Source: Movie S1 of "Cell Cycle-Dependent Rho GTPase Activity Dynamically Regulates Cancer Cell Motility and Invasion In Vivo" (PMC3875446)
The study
The authors implant human cancer cells carrying the cell cycle indicator Fucci into immunocompromised NOD/SCID mice, film them in the anaesthetised animal by intravital multiphoton microscopy, and ask whether cell movement and cell cycle phase are related.

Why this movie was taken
It is part of the first description of the living tumour. HCT116 human colon cancer cells with no other treatment were inoculated under the skin and imaged some 4 to 5 weeks later, apparently at the edge of the tumour mass. Nuclear Fucci colours: green (mAG-hGem), S/G2/M; red (mKO2-hCdt1), G1; yellow (both), early S. Blue is collagen fibres of the interstitium, seen by second harmonic generation. The printed clock appears to be h:min:s, from 00:00:00 to 00:59:00; playback is 300x. The first frame has a 100 µm scale bar and the last a 50 µm bar, so the magnification changes; the sequence may be replayed at different zooms (unsure). Frame interval not stated.

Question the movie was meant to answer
How do cancer cells in different cell cycle phases behave at the border between tumour and interstitium?

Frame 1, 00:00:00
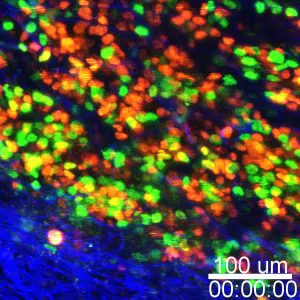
Each HCT116 colon cancer cell here reports its cell cycle phase through two proteins that ubiquitin ligases destroy in turn. SCF-Skp2 clears hCdt1 once S phase begins, so mKO2 accumulates in G1. APC/C-Cdh1 clears geminin from late mitosis through G1, so mAG marks S, G2 and M, and both reporters overlap briefly at S entry. Because the probes are nuclear, the movie follows nuclei, while cell bodies and protrusions stay unseen. The host supplies collagen, seen by its second harmonic signal, and blood flow. The experiment asks whether cells in one phase move more than others where tumour meets interstitium.

At the start, the tumour is cycling asynchronously: G1 nuclei are abundant, but S/G2/M nuclei are mixed among them, often as immediate neighbours, including in nests bordering the collagen. Nuclei carrying both signals are probably entering S phase, though overlap of nuclei at different depths could mimic this. The cells form packed clusters separated by nucleus-poor strips with faint collagen, probably stroma or vessels. Beyond the margin, dense fibrillar collagen holds few labelled nuclei, so this edge shows no broad invasion. One large round body there is bright in both reporter channels but has no clear outline of its own in the collagen channel; it may be an autofluorescent host cell, a dying cell or an unusually large double-positive tumour cell. Motility cannot yet be judged.

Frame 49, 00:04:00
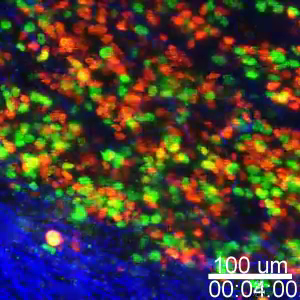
The tumour tissue, more than its individual cells, moves over these four minutes. Nuclei of different phases on the collagen side shift together by only a few micrometres and keep their neighbours, as expected if the living tissue is being displaced and slightly deformed, probably by breathing, pulse or relaxation. No nucleus convincingly travels on its own. Slow crawling is not excluded, because a cell moving at 1 µm/min would gain only about one-third of a nuclear diameter.

Some nuclei dim or lose their outlines while others appear, including an S/G2/M nucleus at the margin and a G1 nucleus near the round body. The collagen fibres blur at the same time, so a changed optical plane explains this better than invasion. Apparent phase switches are suspect too: hCdt1 and geminin typically build up over hours. The round body stays put as its channel balance fluctuates, leaving its identity open. G1 and S/G2/M cells remain intermixed at the edge.

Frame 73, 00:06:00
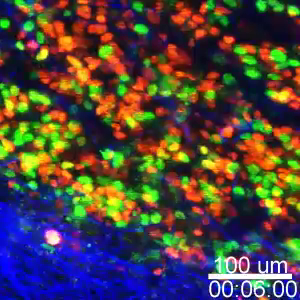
The tumour edge keeps its cellular arrangement over these two minutes. Cells in G1 and in S/G2/M hold the same neighbours in the marginal nest and deeper in the mass, and remaining shifts are only about a micrometre or two. Neither phase yet shows a motile subset, although two minutes is too short to exclude slow crawling.

The G1 nucleus that had appeared beside the round body now fades, and S/G2/M nuclei farther along the margin dim, while many deeper nuclei of both phases sharpen. Such mixed, reversible changes support tissue drifting through the focal plane rather than Fucci degradation or invasion. Another G1 nucleus becomes visible in the collagen with no path leading to it, so it probably rose into focus. The round body stays put and keeps its strong mKO2-channel signal, but its mAG-channel signal starts to fall as the collagen over it brightens. Its changed look therefore reflects a different layer of tissue more than a change of phase.

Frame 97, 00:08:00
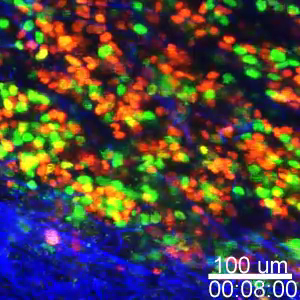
The tumour margin holds its architecture for another two minutes. Cells in G1 and in S/G2/M keep the same neighbours, and the common drift is again only one or two micrometres. The small G1 nucleus lying in the collagen also stays put, so nothing shows it to be an active invader.

Depth still explains most of the signal changes. The G1 nucleus beside the round body returns after fading, a curved collagen fibre sharpens near the marginal nest, and the S/G2/M nucleus at the nest's edge dims. Real reporter turnover would not restore a nucleus in place within minutes while a fibre sharpens too.

The round body loses more mAG-channel signal without moving, whereas its mKO2-channel signal stays strong. This continues the fall that began by 6 minutes just as the tumour mass becomes brightest. A focal change across a body that is thin in the mAG channel is plausible, and its identity stays open. No division is recognisable, which is unsurprising over so small a fraction of a cycle that typically lasts most of a day.

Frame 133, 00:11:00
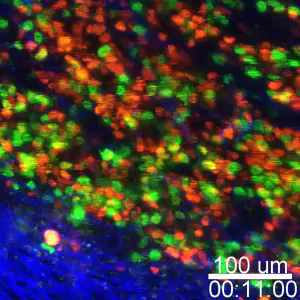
The tumour's marginal cells still do not advance into the collagen. Instead, the living tissue appears to move further through the optical plane. Signal drains from both phases in the nest beside the interstitium, while its outlying S/G2/M nucleus strengthens in place and a mixed group of G1 and S/G2/M nuclei farther along the edge sharpens. A curved collagen fibre and the straighter fibres nearby fade by the end, so cells and matrix change together. Jagged nuclear outlines suggest faster motion during scanning, probably breathing or heartbeat.

As the nest dims, several nuclei that carried both signals resolve into separate G1 and S/G2/M neighbours. Some apparent early-S cells were therefore probably depth overlap or saturated signal; true S entry would not reverse this way.

The round body regains mAG-channel signal progressively without moving, and the slim mAG-channel-positive object lying against it, visible since the start, strengthens with it. The slim object could be a tumour nucleus or autofluorescent host material; no approach or engulfment is visible.

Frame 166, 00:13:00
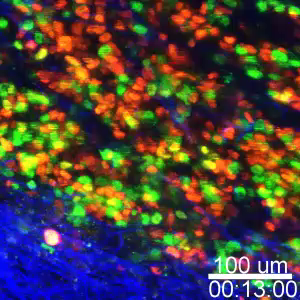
The tumour edge partly returns to an earlier optical plane, so the tissue seems to rock back and forth rather than drift one way. The marginal nest regains signal in both G1 and S/G2/M nuclei, and the curved collagen fibre beside it reappears. Meanwhile, the nest's outlying S/G2/M nucleus, the G1 nucleus beside the round body and two S/G2/M nuclei farther along the edge all dim in place. Breathing and heartbeat cycle too fast to cause a reversal over minutes, which corrects my first explanation; they better fit the jagged outlines, now fewer. Slow changes in tissue tension, perfusion or anaesthesia are more likely.

A small S/G2/M profile appears at the nest's inner flank with no path leading to it, so it probably rose from another depth. The round body stays put, and the slim object beside it fades without being engulfed. After 13 minutes, neither phase shows a cell clearly crawling relative to its neighbours.

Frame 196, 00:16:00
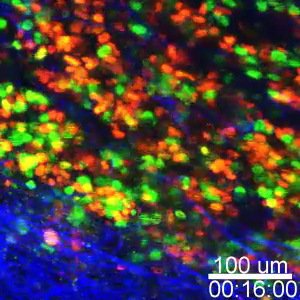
The tumour edge shifts again to another depth, mostly around the 15-minute mark, and its cells keep their places. The straight collagen bundle along the nucleus-poor strip becomes sharp and continuous as the mixed G1 and S/G2/M group near the interstitium dims. This supports the strip being a collagen-lined stromal partition, perhaps beside a vessel. In other tumours such bundles can guide migrating cells, but no nucleus travels along this one: the G1 nucleus touching it fades in place.

The round body loses signal, especially in the mAG channel, just as the neighbouring G1 nucleus returns. The two have repeatedly alternated this way, so they probably lie at different depths and pass through focus in turn, which weakens any physiological reading of the round body's flicker. A small S/G2/M nucleus outside the nest gains a crisp rim and darker centre without rounding up or dividing. The streaked pair beside it probably reflects brief tissue motion. Still, neither phase shows a convincing crawler.

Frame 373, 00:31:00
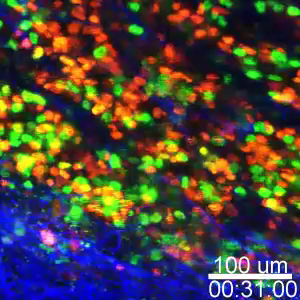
The tumour edge keeps its architecture over 15 minutes, which makes the lack of invasion more informative: a cell crawling at 1 µm/min would now have moved roughly a nuclear diameter or more, yet no recognisable G1 or S/G2/M nucleus clearly leaves its neighbours. Slower crawling, or movement in depth, remains possible. At one end of the imaged border, the round body and nuclei deep in the mass shift together by about 3–4 µm along the border, while those at the other end barely move, so the living tissue has probably stretched slightly.

Both reporters dim across the tumour at 17–19 and again at 25–28 minutes, then recover. With the dips near 3 and 11 minutes this forms a regular cycle of about eight minutes, and the round body loses mAG-channel signal when the nest is brightest. Opposite changes in one field point to rhythmic rocking through focus rather than protein turnover; its cause is unknown, perhaps temperature or anaesthesia control. The streaked pair resolves into two separate S/G2/M nuclei, and the rimmed nucleus beside them looks filled, so neither shows division.

In the last minute, mAG-channel-positive bodies appear in the collagen beside the round body, one about 18 by 6 µm. None lay there at the matching stage of the earlier cycles, so they are the first candidates for moving cells.

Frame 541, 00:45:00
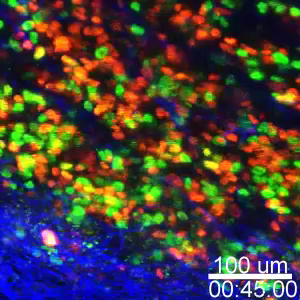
The tumour nuclei of either phase still show no convincing crawling after another 14 minutes. Marginal and deeper nuclei keep their neighbours, and what moves is the tissue: nuclei shift along the border by about 2 µm at one end of the imaged region and 3–4 µm at the other, G1 and S/G2/M cells alike, as expected of slight stretching. Very slow crawling remains possible.

Both reporters dim through the mass around 34 and again at 41–43 minutes and then recover, continuing the eight-minute rhythm. The round body stays bright meanwhile, so a uniform loss of illumination is unlikely. Merged double-positive patches in the marginal nest separate further into G1 and S/G2/M neighbours, again warning against counting them as early S.

The livelier events lie in the collagen. The mAG-channel-positive body that appeared beside the round body at 31 minutes becomes much larger and lobed within one minute, then more compact, and a second body appears nearer the round body at 34. Both then hold their places to 45 minutes while their brightness rises and falls with depth. Rapid arrival and reshaping followed by rest would suit a host leukocyte, probably autofluorescent, though an S/G2/M tumour cell or debris carried by an unlabelled cell cannot be ruled out.

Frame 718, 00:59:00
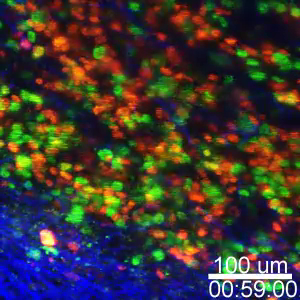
The tumour edge ends the hour much as it began: cells in G1 and in S/G2/M keep their neighbours, and neither phase sends a recognisable tumour nucleus from the nest into the collagen. Sustained crawling even at 0.2 µm/min would have gained about a nuclear diameter by now, so most of these cells are probably nearly stationary. Slower movement, or movement in depth, remains possible.

The exception lies already in the collagen. Between 48 and 49 minutes the larger mAG-channel-positive body vanishes from its site below the round body while the one beside it suddenly enlarges, and this arrangement lasts to the end. A fast-moving cell, perhaps a host leukocyte, explains this better than the reversible depth cycle.

The tissue itself stretches slightly: since 45 minutes, nuclei at opposite ends of the field, of either phase, have moved apart along the border by about 2 µm each. Both reporters dim around 51 minutes, recover, then dim again from 57, as the eight-minute rhythm continues. As they do, two S/G2/M nuclei near the collagen and the round body's G1 neighbour sharpen in place, which fits another depth shift.

No convincing phase transition or division appears, perhaps because focus changes hide the few expected per hour. A subtle phase difference would need tracking relative to neighbours.

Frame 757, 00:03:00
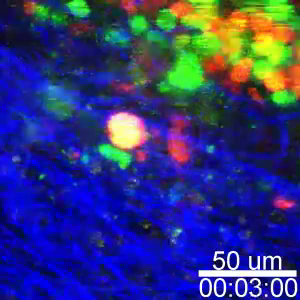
The same stretch of tumour border returns at higher magnification with the clock reset, and its nest, round body and collagen change as they did at the same clock times, so this is most likely the same hour replayed and not later biology. Collagen still forms a dense fibrous mat beyond the nest, and no cell of either phase enters it over these three minutes. A granular G1 patch at the nest's rim resolves in place into separate G1 nuclei, while a G1 profile beside the round body sharpens as nearby collagen changes too. Both fit a depth shift, since hCdt1 could hardly accumulate so fast.

The round body is about 19 µm across, against 11–12 µm for typical tumour nuclei, so its signal probably fills a whole cell, perhaps an autofluorescent macrophage or a dying cell. It loses mAG-channel signal at one minute, when the slim object against it also dims, and both recover. A curved fibre bounds a nucleus-poor space about 30 µm wide, possibly a vessel or adipocyte.

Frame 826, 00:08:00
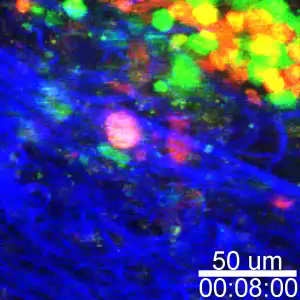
The tumour edge passes through another depth shift while its cells hold their places. The order matches the first pass: the round body's G1 neighbour fades by 4-5 minutes and returns by 8, as the curved fibre and straight collagen bundle sharpen. This strongly supports a replay, so it adds resolution but no independent evidence.

The broad S/G2/M patch at the nest's edge shrinks while a small S/G2/M nucleus becomes distinct beside it. Nothing rounds up or divides, so two nuclei at different depths fit best. Several double-positive nuclei in the nest become sharper, making some of them credible early-S cells, though overlap remains possible.

The round body loses mAG-channel signal from about 6 minutes, in alternating stripes at 7, so the signal varies within one scan, far too fast for geminin turnover. Deeper in the collagen, fibres now outline a hole about 11 µm wide, perhaps an unlabelled host cell or a capillary. The G1 nucleus embedded there stays put.

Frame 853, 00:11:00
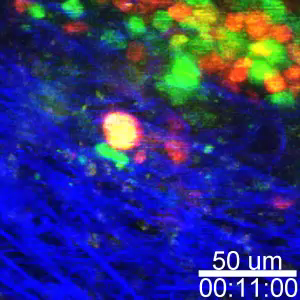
The tumour edge passes into another tissue layer, and the order again matches the first pass, so this adds detail, not independent evidence. Neither phase sends a cell outward: the G1 nucleus embedded in collagen dims in place, while S/G2/M and G1 nuclei farther along the border come into view with no path leading to them.

The collagen now resolves into straight, parallel bundles running roughly along the tumour border. In mammary tumours, fibres tangential to the edge are associated with confinement and perpendicular ones with invasion, so this layer may act as a barrier, though the movie cannot test that. The 11 µm hole is lost by 9 minutes, leaving its identity open.

Several double-positive nuclei in the nest turn mainly G1 as saturated signal falls, which weakens my case for them as early-S cells. The round body and slim object regain mAG-channel signal from 9 minutes without moving, again too fast for geminin synthesis.

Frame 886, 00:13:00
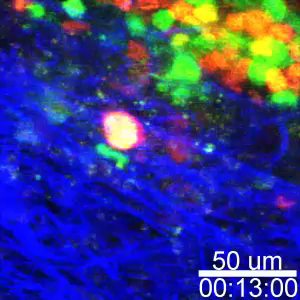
The tumour edge partly returns to its earlier layer, as in the first pass, and its cells keep their places. Several nuclei in the nest regain strong mAG and mKO2 signal in place, undoing their recent turn toward G1. hCdt1 and geminin could not reverse together in two minutes, so these nuclei remain uncertain as early-S cells.

Collagen is where the layers differ most. The straight, parallel bundles give way to wavier fibres that cross and frame small openings, while the curved fibre near the nest reappears. The host matrix is therefore layered and partly woven, so my tangential-barrier idea applied to only one depth. Small grainy bodies among the fibres fade or sharpen without travelling; they are probably autofluorescent host cells or debris.

The round body keeps strong mKO2 and mAG signal, with the mKO2-channel profile the wider of the two. Brighter collagen now lies across it, but the fibres do not follow its outline, so the collagen channel says little about what it is. The slim object thins in place, while the G1 neighbour dims.

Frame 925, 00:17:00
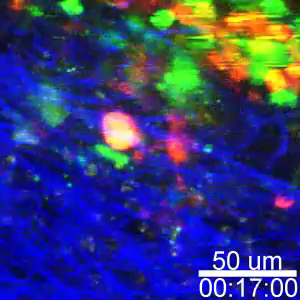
The tumour edge passes into another layer mainly between 14 and 15 minutes, repeating the first pass, and its cells still do not invade. On the collagen side, the G1 nucleus beside the round body brightens in place, a smaller mKO2-positive profile appears against the round body, and the G1 nucleus embedded in collagen strengthens. Three such nuclei are unlikely to accumulate hCdt1 together within minutes, especially as the straight bundle sharpens while the woven fibres outside blur.

A ring of collagen about 13 µm across surfaces around 15-16 minutes and is lost by 17. It could enclose an unlabelled host cell or a capillary. The slim object straightens into a rod without moving, so its changing outline probably reflects depth, not crawling.

The round body loses mAG-channel signal at 15 minutes, in stripes, then largely recovers. This is its third such dip, after those near 1 and 8 minutes, and each comes as the nest brightens, so the two probably lie at different depths in tissue that rocks about every seven to eight minutes. Streaked nest nuclei at 17 minutes suggest brief tissue motion, obscuring any phase change there.

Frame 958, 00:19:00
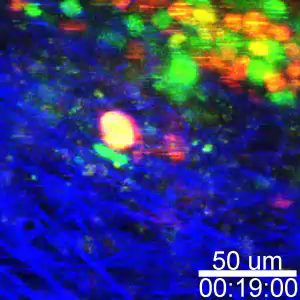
The tumour border enters yet another layer, mostly between 18 and 19 minutes, and its cells of either phase still keep their places. The round body's G1 neighbour and the G1 nucleus embedded in collagen both dim in place as the curved fibre and straight bundle fade. Meanwhile, thick oblique collagen bundles sharpen farther out, framing a gap of about 7 µm. Matrix and nuclei changing together argues against hCdt1 degradation.

In the nest, the streaking eases and separate G1 and S/G2/M nuclei reappear with the same neighbours, so the tissue motion left no rearrangement. Several S/G2/M nuclei and one double-positive nucleus become clearer at its flank. The large S/G2/M profile at the nest's edge rounds to about 15 µm. That could be an enlarged G2 nucleus or overlapping nuclei; mitotic rounding is possible, but no division follows here.

The round body regains mAG-channel signal across its core within two minutes, leaving an mKO2-channel rim. The rim's return suggests its appearance depends on depth, so it identifies neither cell type nor phase.

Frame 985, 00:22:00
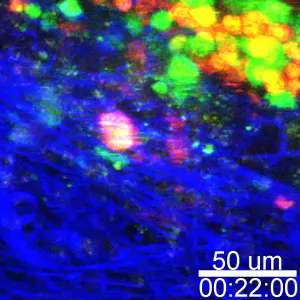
The tumour edge moves to another depth, mostly between 21 and 22 minutes, and cells of both phases keep their places. The thick oblique collagen bundles give way to finer, wavy fibres, and a ring about 13 µm across surfaces among them, perhaps around an unlabelled host cell or a small vessel. The curved fibre bounding the nucleus-poor space returns from 20 minutes, while the G1 nucleus embedded in collagen brightens without travelling.

In the nest, many nuclei gain both signals and crisp outlines together. S entry in an asynchronous population would not be synchronised within minutes, so depth and saturation explain this better. The large S/G2/M profile at the nest's edge becomes more angular, and a separate nucleus about 8 µm wide resolves beside it; this weakens mitotic rounding and favours neighbours at different depths.

The round body loses mAG-channel signal in stripes at 22 minutes as the slim object fades, leaving a small bright grain at its end. Such rapid loss again cannot be read as geminin destruction.

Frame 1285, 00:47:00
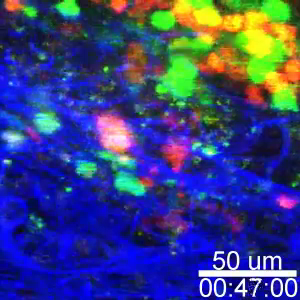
The tumour border gains mAG-channel-positive bodies on its collagen side, and this time they arrive. A small one, about 6 µm wide, lies between the round body and its G1 neighbour from 25 minutes. By 31 a larger patch is there and a second body, about 18 by 6 µm, lies roughly 15 µm away; by 32 the patch has gone and that second body has become a lobed mass about 23 by 12 µm. Another body appears at 34, shifts about 7 µm by 35, and both then keep their places to 47 minutes.

Focus alone explains this poorly. Their sites were empty or only faintly marked at matching stages of the eight-minute depth cycle before 31 minutes, and afterwards stay occupied through whole cycles as the bodies dim and brighten. In infected mouse subcutaneous tissue, neutrophils migrate at about 8 µm/min (PMC2645696), so fast leukocytes, probably autofluorescent, fit; S/G2/M tumour cells or carried debris remain possible. An mKO2-positive fragment shows on the larger body from 34 minutes, which might be engulfed material.

A body farther out in the collagen sharpens from an existing haze, which does suit depth. Known tumour nuclei shift only 1–3 µm, those at opposite ends of the border moving apart, so in either phase stretch still outweighs crawling.

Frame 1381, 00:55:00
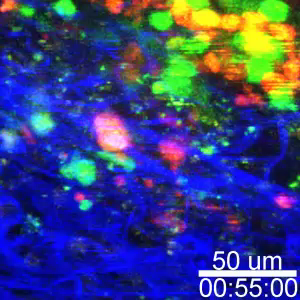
The tumour border now shows a second clear displacement among the mAG-channel-positive bodies in the collagen. The larger one rounds up by 48 minutes and is gone from its site by 49, when its neighbour suddenly spans about 23 µm instead of 10 before rounding to about 16–18 µm. The area lost at one site is nearly matched by that gained at the other, and the change lasts through most of a depth cycle, so a cell that moved about 15 µm within a minute and met its neighbour is the best reading. That is far too fast for typical carcinoma cells but within reach of a leukocyte. Small mKO2-positive fragments stay behind where the body had been.

A smaller mKO2/mAG pair also seems to travel. It lies next to the enlarged body at 54 minutes and, with the same spacing of about 5 µm, some 15 µm farther out at 55. A similar pair stood among the left-behind fragments at 51–52, but one fragment is still there, so that link is a guess. Being so small, the pair may be debris inside an unlabelled moving phagocyte.

Tumour nuclei of either phase shift only 1–2 µm together. The nest dims at 51 minutes and later recovers, as the round body gains and then loses mAG-channel signal.

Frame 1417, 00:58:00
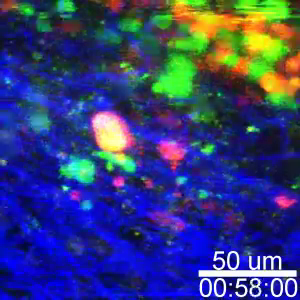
The tumour border enters another tissue layer, mostly between 57 and 58 minutes, and its cells of either phase still do not crawl outward. The curved fibre and straight bundle fade together with two mAG-channel-positive bodies farther along the collagen. Meanwhile, S/G2/M profiles surface near the margin with no path leading to them, and several double-positive patches in the nest again give way to G1 and S/G2/M signal.

The body that moved near 49 minutes now keeps its place and irregular outline. A leukocyte may pause like this between bursts, as these bodies already did from 35 to 47 minutes, so the stillness does not argue against migration. The small mKO2/mAG pair separates from about 4.5 to 8 µm between centres, mainly in the last minute. Both members dim as they part, so a depth shift or tissue strain fits at least as well as movement over these three minutes; they are probably separate bodies.

The round body steadily gains mAG-channel signal without moving, again too fast for geminin accumulation.

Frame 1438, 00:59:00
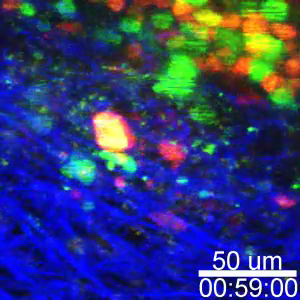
The tumour border ends the replay at another depth, reached within the last minute, with cells of both phases still in place. Oblique collagen bundles sharpen beyond the margin just as the blurred nest resolves into separate G1 and S/G2/M nuclei. Together they point to tissue shifting through focus, not reporter turnover. A few nuclei stay double-positive and remain possible early-S cells.

An mKO2-positive profile in the collagen, about 19 by 7 µm, becomes clearer in place and lies parallel to the bundles. It may be a G1 nucleus confined between fibres, but it does not travel along them. The collagen lying over the round body fades, while the body itself keeps its mAG core and mKO2-channel rim.

The body that moved at 49 minutes stays put again. The mKO2/mAG pair parts by only about another micrometre while dimming. The hour therefore shows mixed phases and a largely stationary tumour edge, beside a few fast bodies in the collagen whose identity is unknown; a small phase difference in tumour cell motility cannot be excluded.

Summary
HCT116 tumour cells report cell cycle phase through timed proteolysis: mKO2-hCdt1 persists in G1, and mAG-geminin persists in S/G2/M. At 0 min the tumour is asynchronous, with both phases intermixed in nests beside dense host collagen. Over the hour, recognisable tumour nuclei of either phase keep their neighbours. The magnified view replays the same hour minute by minute, so it adds detail but no independent evidence.

Two slow tissue movements dominate. The field rocks through focus about every eight minutes: the tumour mass dims near 3, 11, 18, 27, 34, 42, 51 and 59 min, while the round body in the collagen is brightest then. Most signal changes follow this rhythm, so they are not reporter turnover. The field also lengthens by roughly 6–7% along one axis, its ends parting by about 18 µm; this is probably tissue stretch, though slow drift of the scan cannot be excluded.

The real motility lies in the collagen. mAG-channel bodies arrive beside the round body at 31–35 min, rest, and one moves about 15 µm between 48 and 49 min. A small mKO2/mAG pair seems to shift about 15 µm between 54 and 55 min. No convincing division or phase transition is seen.

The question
The movie answers it partly. It shows clearly that G1 and S/G2/M cells coexist at the border and that most hardly move for an hour (wide view 0, 13 and 59 min; magnified view 3, 19 and 59 min). It does not show that either phase moves more. The clear movers carry mAG-channel signal, which in a tumour cell would mean S/G2/M. Their speed makes host leukocytes likelier: neutrophils in infected mouse subcutaneous tissue run at about 8 µm/min (PMC2645696), whereas the leading mAG-positive HCT116 cell leaving a vessel in this study's companion movie advances only some 20 µm over its roughly one-hour clock. A few G1 nuclei lie in the collagen without travelling. Deciding needs z-stacks, tracking relative to neighbours, many cells and longer filming.

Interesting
The moving mAG-channel bodies have no matching outline in the collagen channel, and one carries and then leaves mKO2-positive fragments. They could be autofluorescent phagocytes handling tumour debris or, less likely, tumour cells. Autofluorescence marks highly phagocytic macrophages in mouse skin (PMC9619110). I am confident that bodies moved, but not of what they are. Spectral imaging, a constitutive tumour label and host neutrophil or myeloid reporters would separate these.

The round body, about 19 µm across, lengthens steadily, from about 1.1 to 1.4 times as long as wide, through seven depth cycles. A change that persists through the rocking suggests real reshaping more than a changing section, and it exceeds the tissue stretch. It may be a living macrophage, a dying cell or a double-positive tumour cell. I am moderately confident of the change, but not its cause. Rapid z-stacks with macrophage and death markers would test this.

S/G2/M nuclei seem common among the scattered cells outside the nest (magnified view, 3 and 59 min). Better oxygen or growth factor supply near stroma could favour cycling, or cycling cells could disperse more. Confidence is low without counts, and some of these bodies may not be tumour cells. Phase could be scored against distance from collagen in 3D, with hypoxia and vessel labels.

